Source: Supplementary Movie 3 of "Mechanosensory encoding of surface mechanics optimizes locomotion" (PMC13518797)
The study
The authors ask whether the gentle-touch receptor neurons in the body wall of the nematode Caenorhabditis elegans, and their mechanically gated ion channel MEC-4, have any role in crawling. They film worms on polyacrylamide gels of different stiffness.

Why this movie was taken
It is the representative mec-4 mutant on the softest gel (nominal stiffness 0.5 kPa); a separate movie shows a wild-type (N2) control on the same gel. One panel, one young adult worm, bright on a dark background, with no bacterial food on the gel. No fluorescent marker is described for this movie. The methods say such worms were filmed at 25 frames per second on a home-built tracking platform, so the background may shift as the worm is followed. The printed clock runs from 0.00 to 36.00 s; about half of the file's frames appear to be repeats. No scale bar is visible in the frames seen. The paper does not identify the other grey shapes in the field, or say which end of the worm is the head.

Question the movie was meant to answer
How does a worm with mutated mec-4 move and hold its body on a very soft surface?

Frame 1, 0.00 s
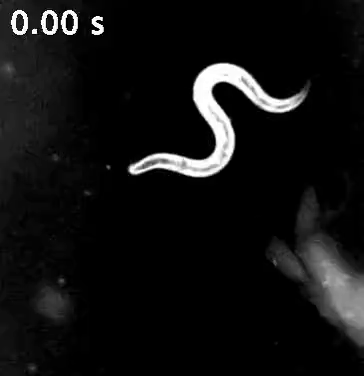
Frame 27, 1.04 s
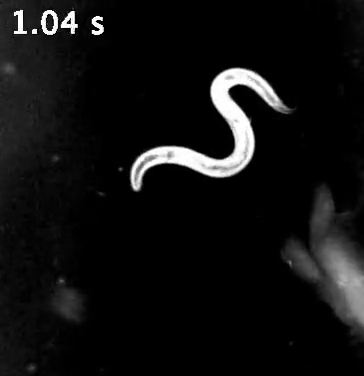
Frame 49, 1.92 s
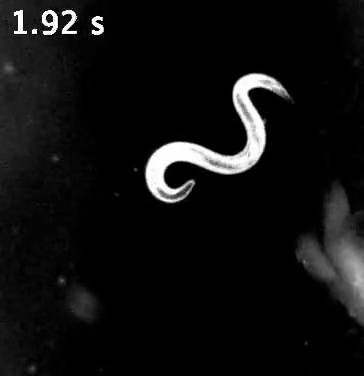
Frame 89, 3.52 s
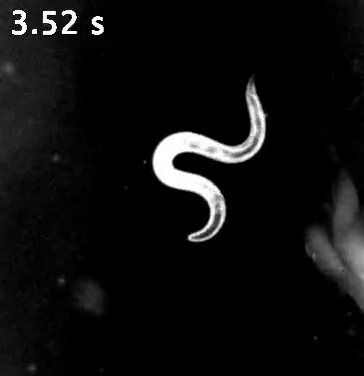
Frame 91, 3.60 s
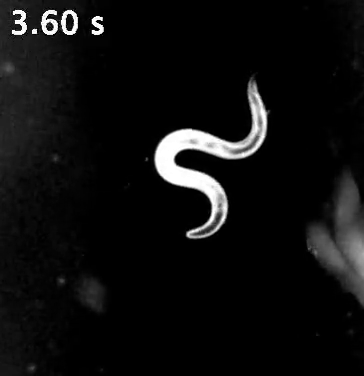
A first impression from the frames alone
The mutant crawls as if on a more resistive surface: deep, slow bends with little slip on a gel where N2 slips. Frames: the trunk feeds through strongly curved bends that stay nearly fixed against gel specks, and the outline is compact (folded S near 3.76-5 s, narrow rear hook at 13.12 s). The notes put N2 at about half this curvature, about twice the side-switching rate and several times the slip, with no faster travel along the body. Established: C. elegans shifts towards slower, shorter-wavelength bending as external resistance rises. Inference: bend depth, slow alternation and grip may be one linked gait state rather than three defects. Either MEC-4 signals normally help set the gait to the load, or this animal met higher drag, for example from a thinner water film. The second option is easily missed.

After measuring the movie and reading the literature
Touch-mutant worm grips soft gel; control worm skids
In one film of each, a touch-channel mutant on the softest gel bends twice as deeply, more slowly and with little skidding, while a normal worm skids; the films cannot tell whether the mutation, the deep bends themselves or a wetter gel made the difference in grip.

What could not be tested comes first. There is one mutant and one N2 animal on 0.5 kPa, no film-thickness measurement, no rescue and no overlap in bend depth large enough for a matched comparison. The cause of the grip difference is therefore open.

The first reader said the mutant crawls as if on a more resistive surface. The movement is as described, but one yardstick was wrong. Many specks are fixed to the camera view while other debris drifts with the stage. Judged by the fixed specks, N2 thrashes on the spot. The drifting layer shows that it travelled across the gel at about the mutant's centroid speed (0.037 and 0.035 body lengths/s).

After correction the contrast survives. The mutant bends twice as deeply (10.6 against 5.3), alternates about half as often (0.13-0.21 against 0.34-0.36 Hz) and slides sideways less (ratio 0.14 against 0.64). Its body re-enters its own track within about a third of a body width; N2 misses by a body width or more.

Are deep bends, slow rhythm and grip one state? A force-balance fit, which recovered known values in simulated data, gave a sideways-to-lengthwise drag ratio near 10 for the mutant and 2.5 for N2; with other lags, trimming and bootstrap, 8-12 against 2.5-3. With an equal, fixed drag ratio, the shapes do not give the observed slip. A wetter N2 worm would explain this, and the passages read mention no film control.

Three measurements speak against a simple difference of surface. Within N2 the ratio rises with bend depth from 1.75 to 4-5. In the mutant's reversal it falls to 4. The one-ratio model fits N2 less well (residual 0.0365 against 0.018). Posture may itself create grip, so I lowered the wetting explanation to 0.45 and raised this rival to 0.35.

The posture part is published: higher mec-4 curvature on soft gels, 22 mutant and 25 N2 animals. The 1.25 kPa pair agrees more weakly; agar with food shows no posture difference.

No slip, rate or drag-ratio comparison on 0.5 kPa was found in the text and supplements searched. Figures could not be displayed, and no other paper was opened. The paper says worms do not slip easily, and reports lower traction and higher dissipation in mec-4. The N2 example does slip. Low sliding in this mutant fits lower traction but not obviously higher dissipation; gel and animals differ.

Decisive test: the same fit on the authors' 0.5 kPa recordings with stage positions, matched for bend depth, and both genotypes on one gel.

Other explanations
1. Deep bends raise grip by indenting or grooving the gel. For: within-N2 rise of K from 1.75 to 4-5; slow bending leaves time to indent. Against: the mutant's shallowest quartile (8.3-9.9) has K=8 while N2's deepest (6.1-9.2) has K=4, but depth is not matched. 0.35 as main cause.
2. MEC-4 loss misjudges load and sets a high-resistance gait, no change in drag ratio. For: population posture defect. Against: shapes alone with equal, fixed drag do not reproduce the slip. 0.1 as sole cause.
3. Changed body surface or pressing force in mec-4. For: cuticle coat alters traction in srf-3. Against: paper reports lower mec-4 traction on 1.25 kPa, though little sliding would also give low traction. 0.05.
4. Tracking artefact. Real and large: uncorrected K would be 3.5 and 1.5. The contrast survives correction. Below 0.03 as full explanation.
5. Body build: the mutant is somewhat stouter for its length (area/length about 18.3 px over about 289 px, N2 18.5 over 339). This would make deep bending harder, not easier; effect on grip untested.

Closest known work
Nearest paper OPENED: PMC13518797 (the source; read in part). Same: deeper mec-4 bends on soft gel, with the same two movies. Left as new: the slip and fitted drag-ratio contrast in this pair, K rising with bend depth within N2, and the fixed-speck pitfall.
No other paper was opened. Abstract openings only: PMC4277086, waves shorter and slower in resistive media (same direction, no mec-4 seen); PMC11775665, model of load feedback across media; PMC11057871, friction model of crawling and omega turns.
Searches for wet-surface crawling and mec-4 gait modulation gave no direct match in open titles and abstracts; paywalled work is not excluded, so novelty is weakly tested.

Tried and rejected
Whole-background registration mixed the fixed and moving layers; replaced. Skeletons fail when the mutant crosses itself; those frames were dropped. Edge-halo intensity as a water-film gauge was uninformative because bodies are saturated and background clipped. Movies 6 and 7 were not used for slip: animals leave the field and the stage moves. A depth-matched comparison of K was not possible. 'Shape cannot account for grip' was narrowed to 'shape with an equal, fixed drag ratio cannot', because K varies with bend depth. view_figure failed.

